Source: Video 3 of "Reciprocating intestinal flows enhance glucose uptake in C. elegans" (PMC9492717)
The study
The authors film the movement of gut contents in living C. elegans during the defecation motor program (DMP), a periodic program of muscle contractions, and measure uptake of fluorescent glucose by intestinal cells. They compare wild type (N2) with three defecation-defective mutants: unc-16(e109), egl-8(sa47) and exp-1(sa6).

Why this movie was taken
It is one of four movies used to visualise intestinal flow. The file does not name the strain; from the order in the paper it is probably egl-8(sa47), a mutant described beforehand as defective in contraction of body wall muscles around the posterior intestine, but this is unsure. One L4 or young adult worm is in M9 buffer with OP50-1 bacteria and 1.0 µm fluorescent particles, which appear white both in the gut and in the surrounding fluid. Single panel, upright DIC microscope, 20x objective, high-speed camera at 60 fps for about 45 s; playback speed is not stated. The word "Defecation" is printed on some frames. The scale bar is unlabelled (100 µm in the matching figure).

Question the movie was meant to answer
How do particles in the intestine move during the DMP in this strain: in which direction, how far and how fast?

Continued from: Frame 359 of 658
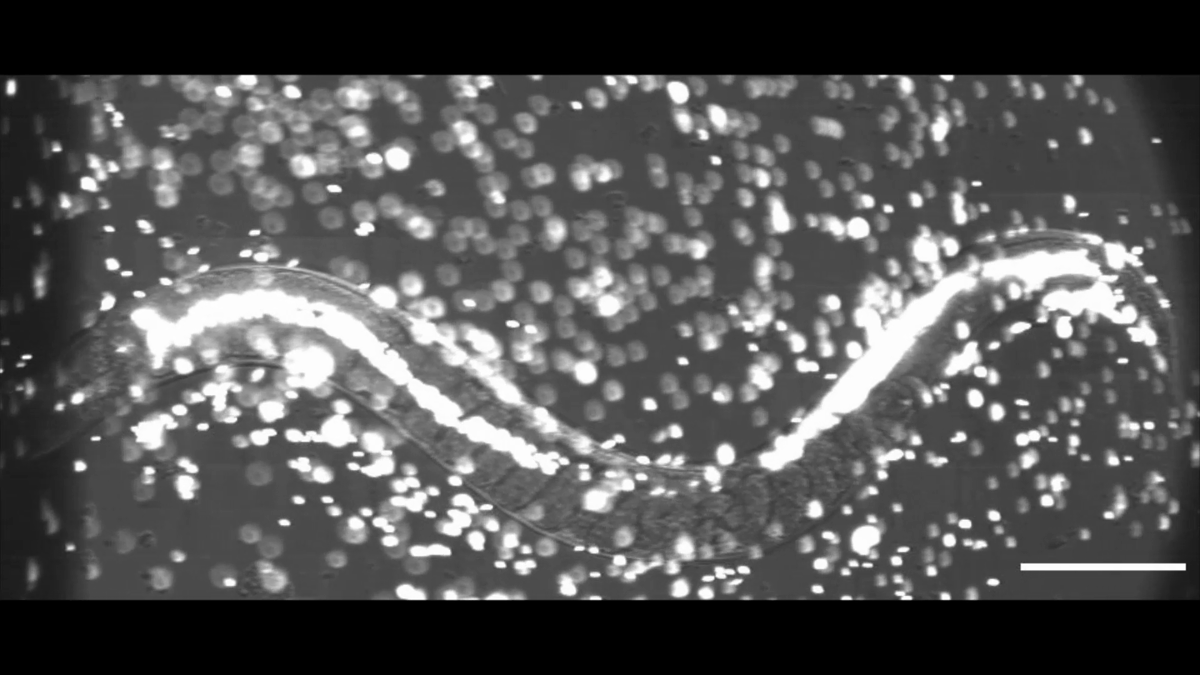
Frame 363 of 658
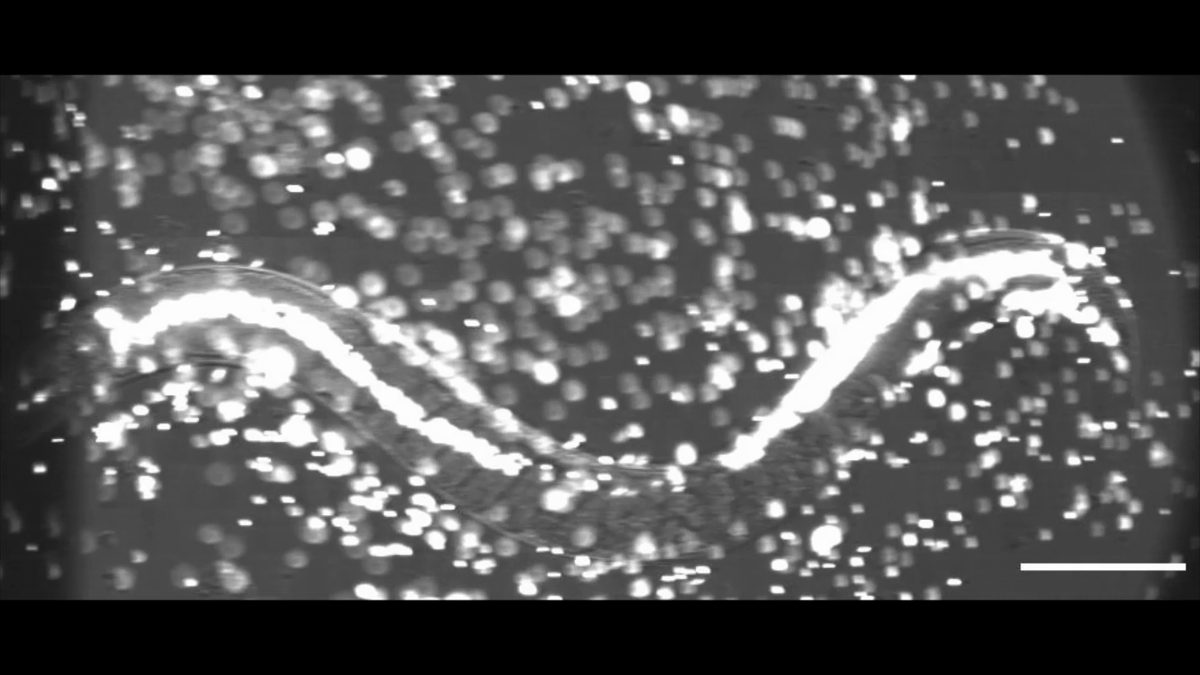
The gut is holding both stores, with no resolved flow over these four frames. The whole worm, its lumen contents and the outside particles move headward together by about 24 µm (if the bar is 100 µm), so the view shifted again; relative to those particles the worm slides tailward by only 1–2 µm at most.

The front of the plug now keeps nearly the same position beside the gonad. The slight headward spread has therefore stalled or become too small to measure, which gives no added support for a posterior squeeze. The neck within the plug near the tail looks fuller, but the oocyte texture smears at the same time, so motion blur could have filled it in without any muscle relaxing or contents moving.

The anterior column still ends at the pharynx, and no stream crosses mid-body. The dense mass stays with the outside particles, and no expulsion is visible.

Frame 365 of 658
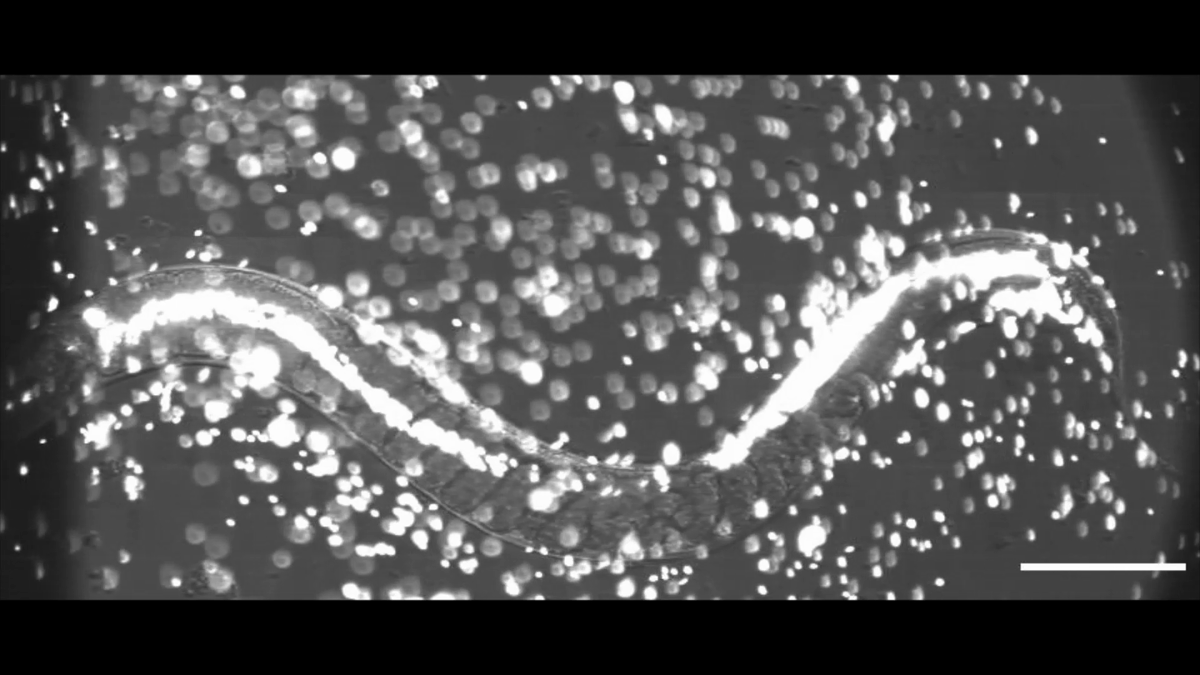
The gut is still holding both stores, and no flow is resolved over these two frames. The worm, its lumen contents and the outside particles all move headward by about 8–9 µm (if the bar is 100 µm), so the view moved again and any slide of the worm is too small to measure. The front of the plug keeps its place beside the gonad, so the slight headward spread has not resumed.

As the motion blur clears, a shallow neck in the plug near the tail can be seen again and the rear of the anterior column separates into clumps. This supports blur, rather than muscle relaxation, as the cause of the fuller neck in the last note. Cell boundaries also sharpen in the row of large blocks beside the sparse mid-body lumen, strengthening their reading as oocytes, though not showing that they press the gut shut.

The thin tail extends well past the plug, with no stream leaving it, so there is no sign that the enteric muscles have opened the anus.

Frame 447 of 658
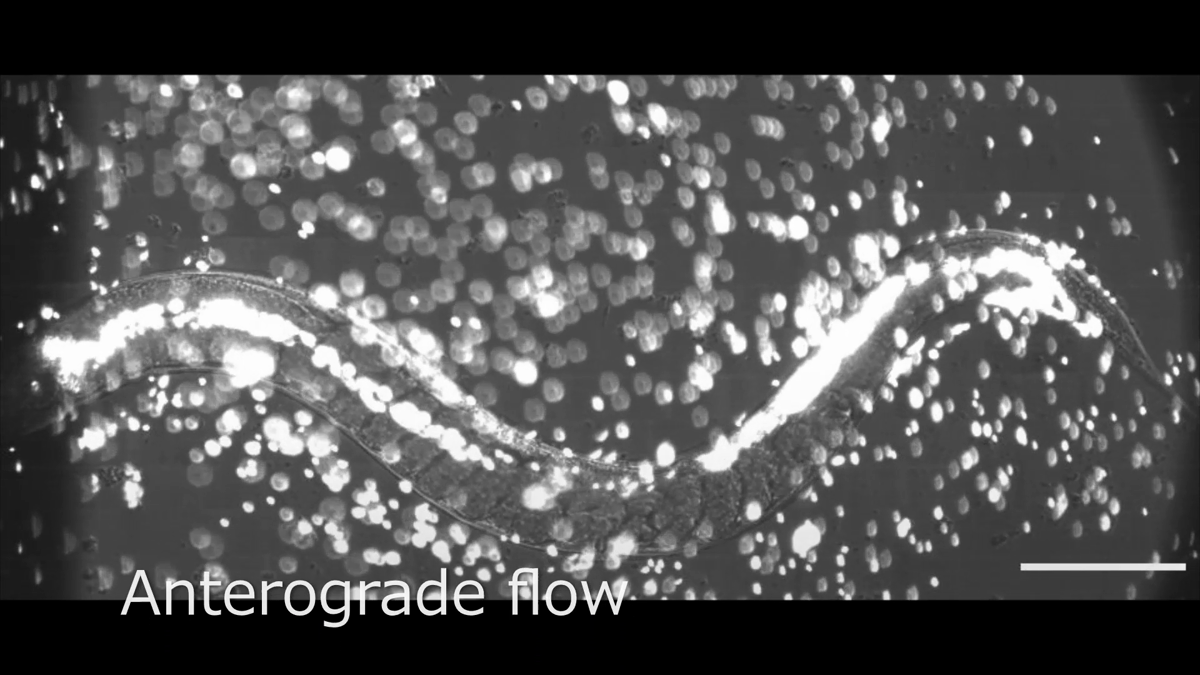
The gut starts a second round of flow, first headward and then tailward. The anterior store holds at first; then its clumps move headward by about 25–30 µm (if the bar is 100 µm) in two steps, around frames 383–393 and 408–421, while the mid-body tissue stands nearly still. The rear half of the store thins to separate clumps and a broad, dense mass packs in behind the pharynx. Focus changes coincide with both steps and exaggerate the thinning and widening, but the displacement remains when equally sharp views are compared.

From about frame 428 the flow reverses. As the printed "Anterograde flow" appears, the same clumps run back tailward by roughly 25 µm and string out toward mid-body, while the body beside them starts to creep headward, by about 8 µm at mid-body and 20–25 µm at the front of the gut. The return is therefore real flow and not body movement. Pressure falling as muscle relaxes would explain it, and the turn toward forward movement may help.

The rear plug becomes thin and broken near the tail as the tail straightens. This could reflect a posterior squeeze, or bending and focus. No stream visibly joins the stores, so pressure may have moved mainly the anterior contents. No expulsion is clear.

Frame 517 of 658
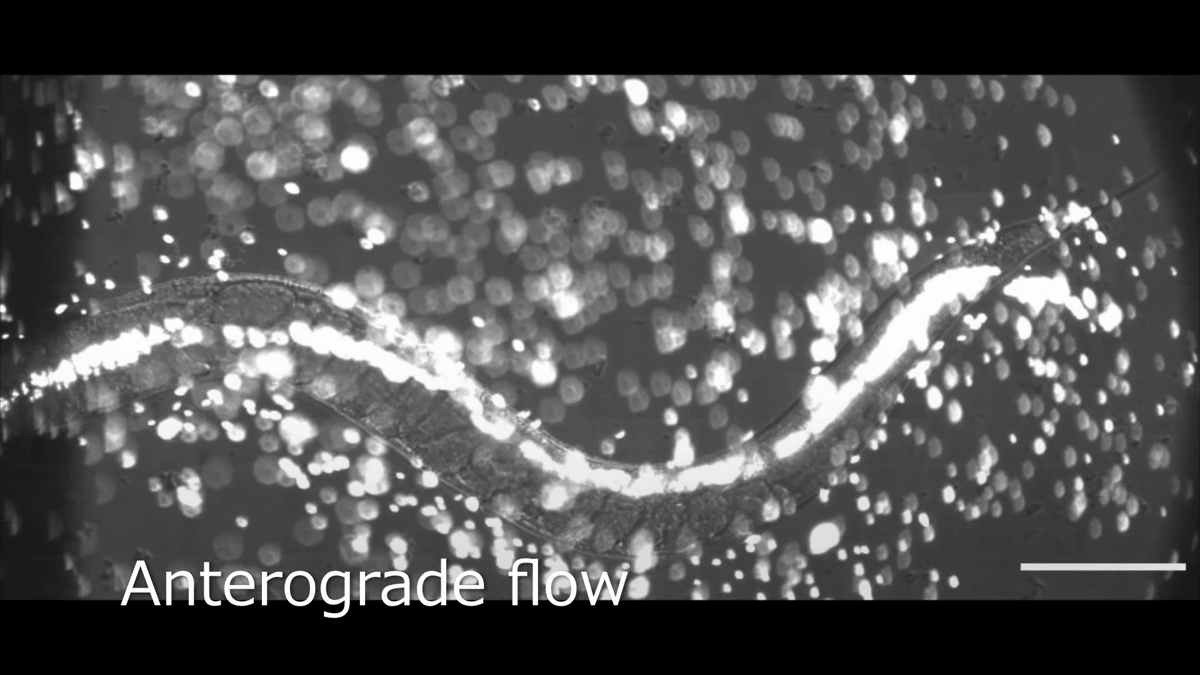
The gut is returning its contents tailward. The clumps of the anterior store travel toward mid-body at about 2 µm per frame at first (if the bar is 100 µm), then fill the formerly sparse lumen and meet the rear plug about midway through. The bridge thickens and persists through focus changes, while the front store thins. Meanwhile the worm's headward movement at mid-body picks up, to about 50 µm over the interval, and the tail then follows. Body movement therefore cannot explain the tailward transport, although the plug's front may have supplied part of the bridge.

Relaxation of the squeezed posterior gut would lower pressure there and draw contents back, which probably also explains why the broken stretch near the tail fills again. Body bending during the forward movement may contribute. The gonad evidently does not hold the mid-body lumen shut, which weakens my earlier guess.

The plug's pointed end pulls away from the dense mass, which stays among the outside particles. No stream links them, so the mass is very probably external and no expulsion is visible.

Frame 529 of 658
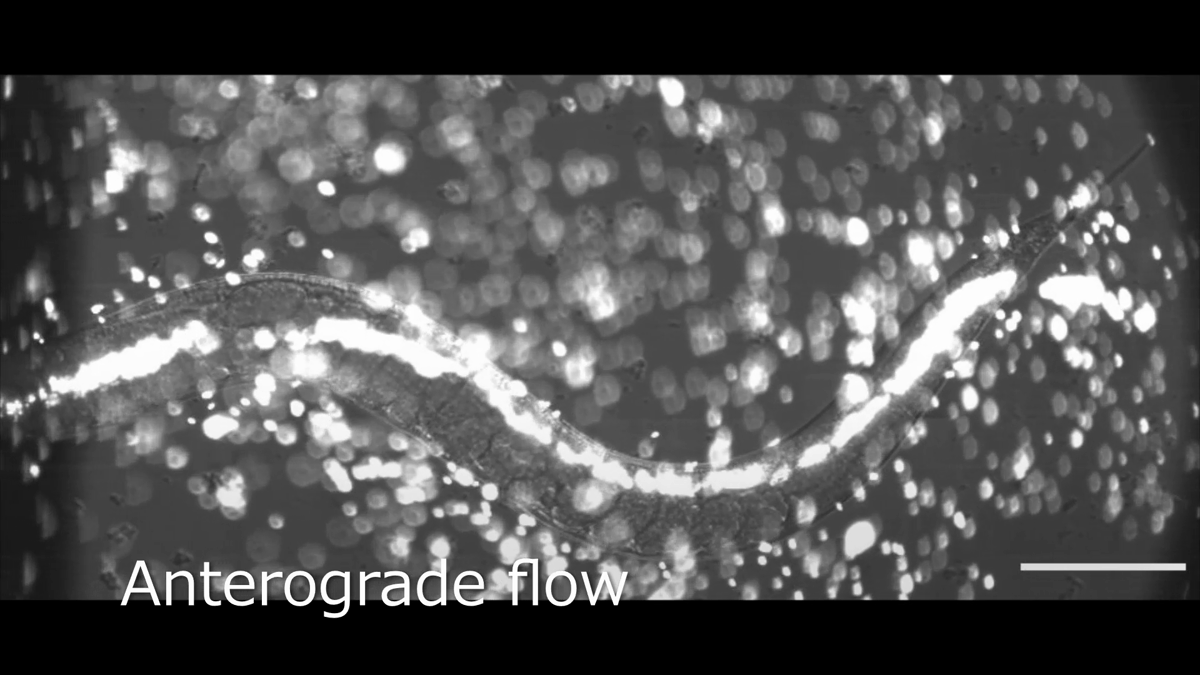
The gut is holding its re-spread contents, and the tailward return has nearly stopped. A chain of particles still runs from the anterior lumen through mid-body to the rear plug, but the lumen just behind the front store is thinning, with one clump fading between it and the mid-body column. At most, the front of that column shifts a few micrometres tailward relative to the neighbouring gonad, which is barely resolvable. This fits pressure evening out after the posterior gut relaxed.

The rear plug becomes slightly slimmer and its existing necks clearer. A sharper focus could produce both, and no stream leaves in either direction, so this is not good evidence for a new squeeze.

The view moves, but relative to outside particles the worm continues about 10 µm headward (if the bar is 100 µm). The plug's tip therefore draws farther from the dense mass, which stays with those particles. This again places the mass outside the body, with no visible expulsion.

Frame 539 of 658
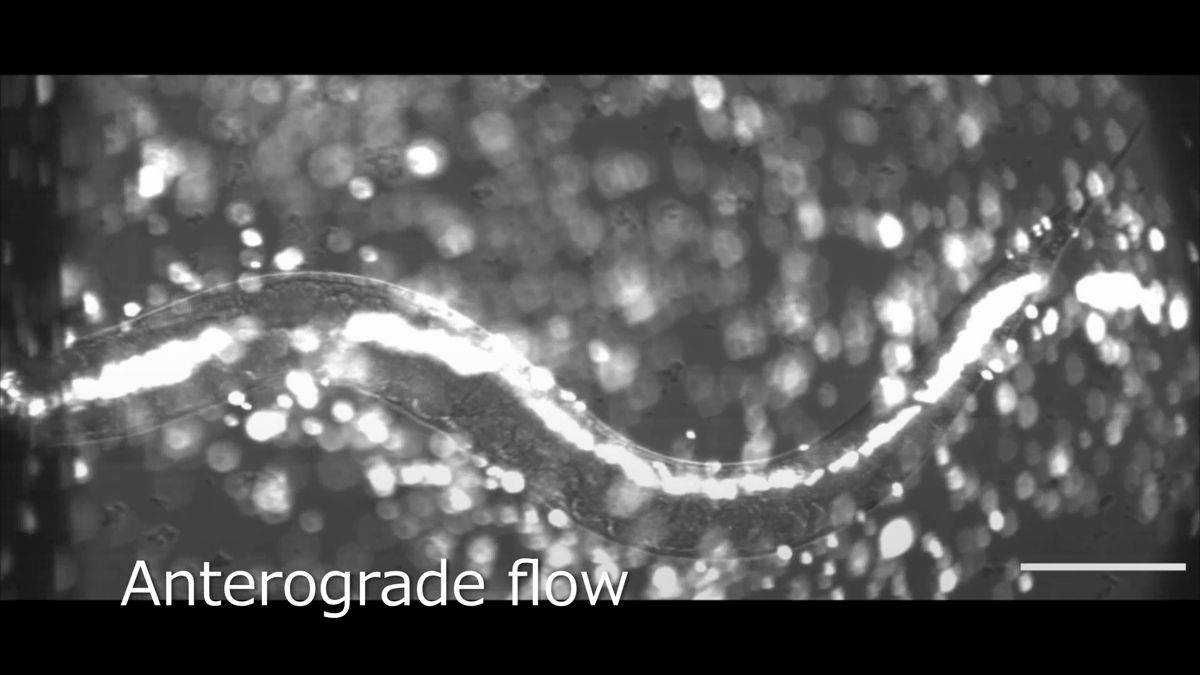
The gut resumes a slow tailward return after its pause. The front store and the plug's tip go on travelling headward with the body, by about 6 µm relative to the outside particles (if the bar is 100 µm), most of the apparent motion being the view shifting. The front of the mid-body column and the clumps ahead of it instead stop following late in the interval, and the clumps edge tailward. Within the body they therefore fall back by roughly 5–10 µm. The printed "Anterograde flow" still fits. The relaxed posterior gut may still be accepting contents, though contents simply lagging behind an advancing body would look the same.

The string between mid-body and the plug becomes slimmer and its necks sharpen. A focus change alters the outside particles as well, so this is weak evidence for a posterior squeeze. The narrow necks suggest that the lumen is nearly collapsed between clumps.

The plug's tip draws slightly farther from the external mass, and no stream leaves it, so no expulsion is visible.

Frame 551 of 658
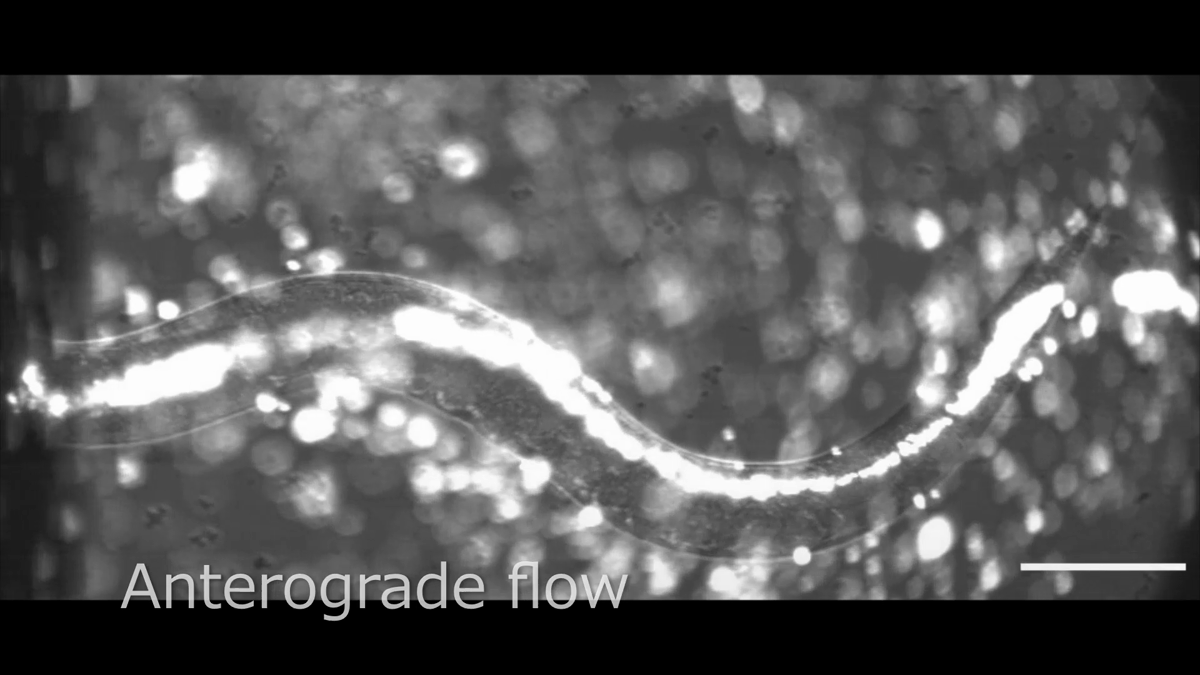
The gut is still moving some contents slowly tailward. Relative to the outside particles, the front store and the plug's tip both travel about 12 µm headward with the body (if the bar is 100 µm), while the blunt front of the mid-body column shifts roughly 5 µm the other way. The gap between front store and column therefore widens, with only faint, defocused clumps left inside it. This fits the relaxed posterior gut still accepting contents, although a focus change may have dimmed clumps at the column's front, and lumen contents can lag behind an advancing body.

The string ahead of the plug is now a slim chain of particles with clear necks, probably a lumen nearly closed around them, with no sharp squeeze visible. The printed label starts fading, as this phase winds down. The tip draws farther from the external mass, and no expulsion is visible.

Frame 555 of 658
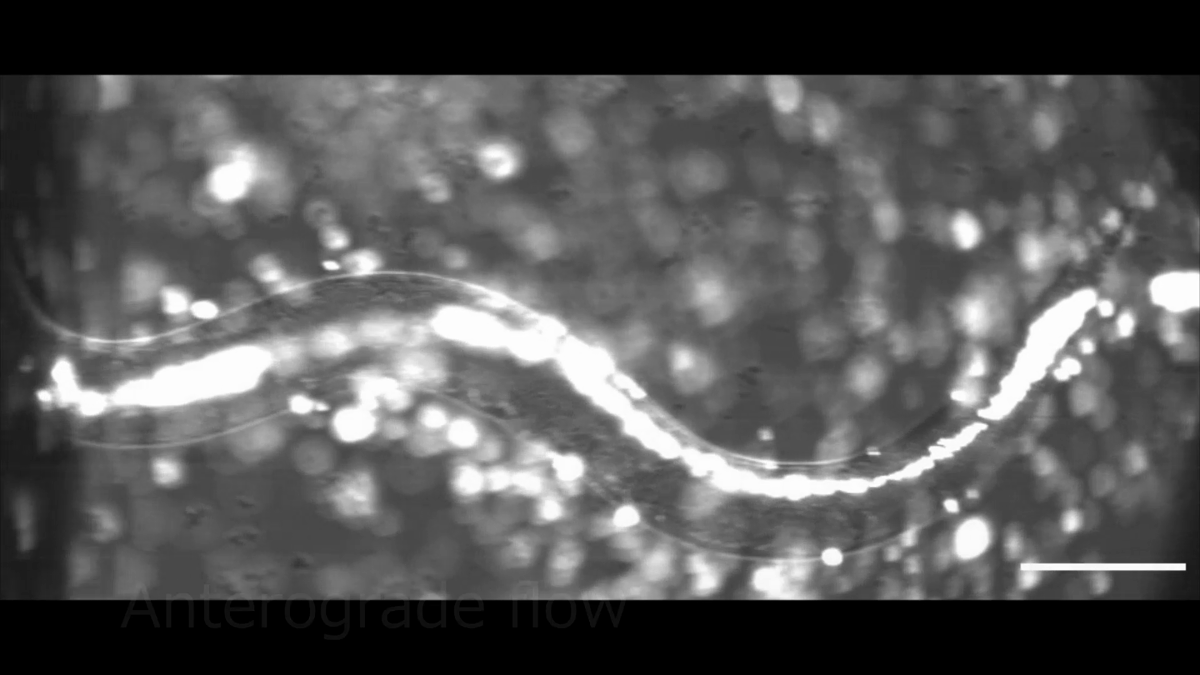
The gut is still passing contents tailward, though very slowly, over these four frames. The worm, its lumen contents and the outside particles shift tailward together by about 23 µm (if the bar is 100 µm), so the view moved. Relative to those particles the body creeps headward by 2–3 µm while the mid-body column and the clumps ahead of it edge 1–2 µm the other way, continuing the drift already under way. This fits a relaxed posterior gut that is still filling, or contents lagging behind the advancing body, even though the printed label has nearly vanished.

A notch now divides the mid-body column just behind its front. It could be a local narrowing of the lumen, but less blur would also reveal it, and the pieces do not separate. The thin neck just ahead of the rear plug was already present, so it is not a new squeeze.

The plug's tip moves only about 2 µm headward relative to neighbouring outside particles, probably with the worm's slow advance. Nothing leaves it, so no expulsion is visible.

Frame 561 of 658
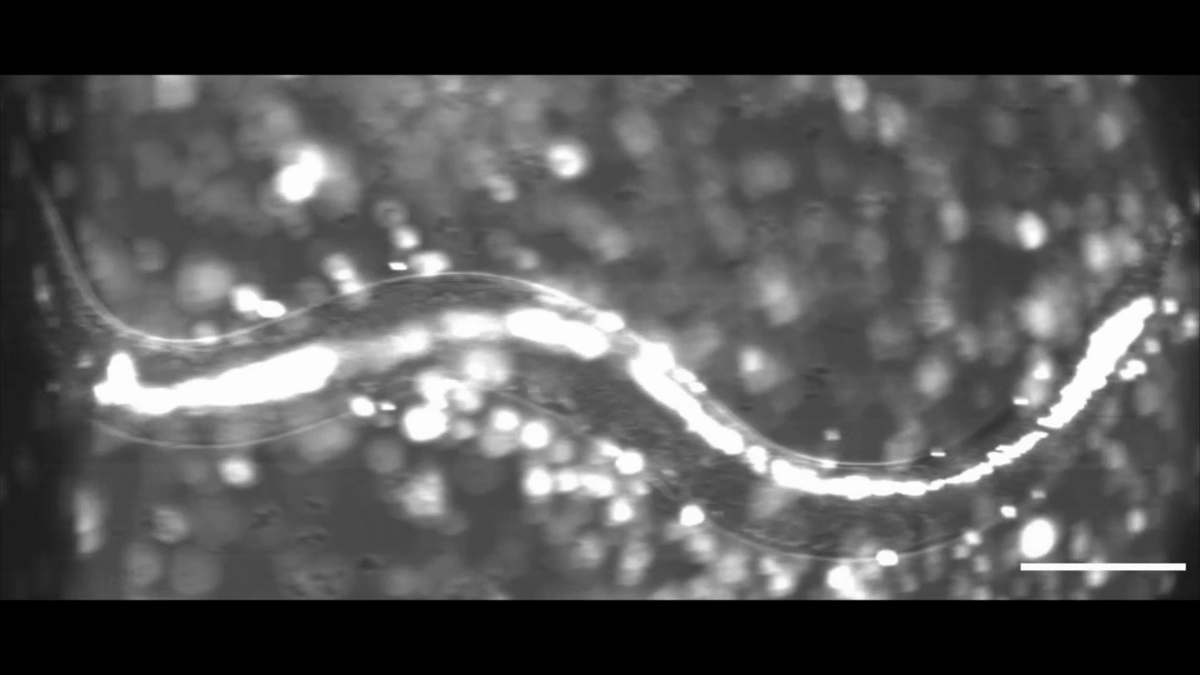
The gut keeps moving some contents tailward. The view moves, but relative to outside particles the worm advances headward by about 6 µm (if the bar is 100 µm), and the front of the anterior store and the plug's tip travel with it. The front of the mid-body column instead shifts up to about 10 µm tailward within the body, and clumps between it and the front store brighten. This fits the relaxed posterior gut still accepting contents, although lagging contents or a focus change could contribute.

The mid-body column also breaks up. Its notch, seen at the last frame, opens into a clear gap late in the interval, and a smaller gap appears farther back. The notch is therefore not just blur. The lumen probably narrows between clumps as the pieces separate, perhaps helped by body bending, since no muscle squeeze is visible.

The rear plug keeps its neck and tip, and nothing visibly leaves it, so there is no sign of expulsion.

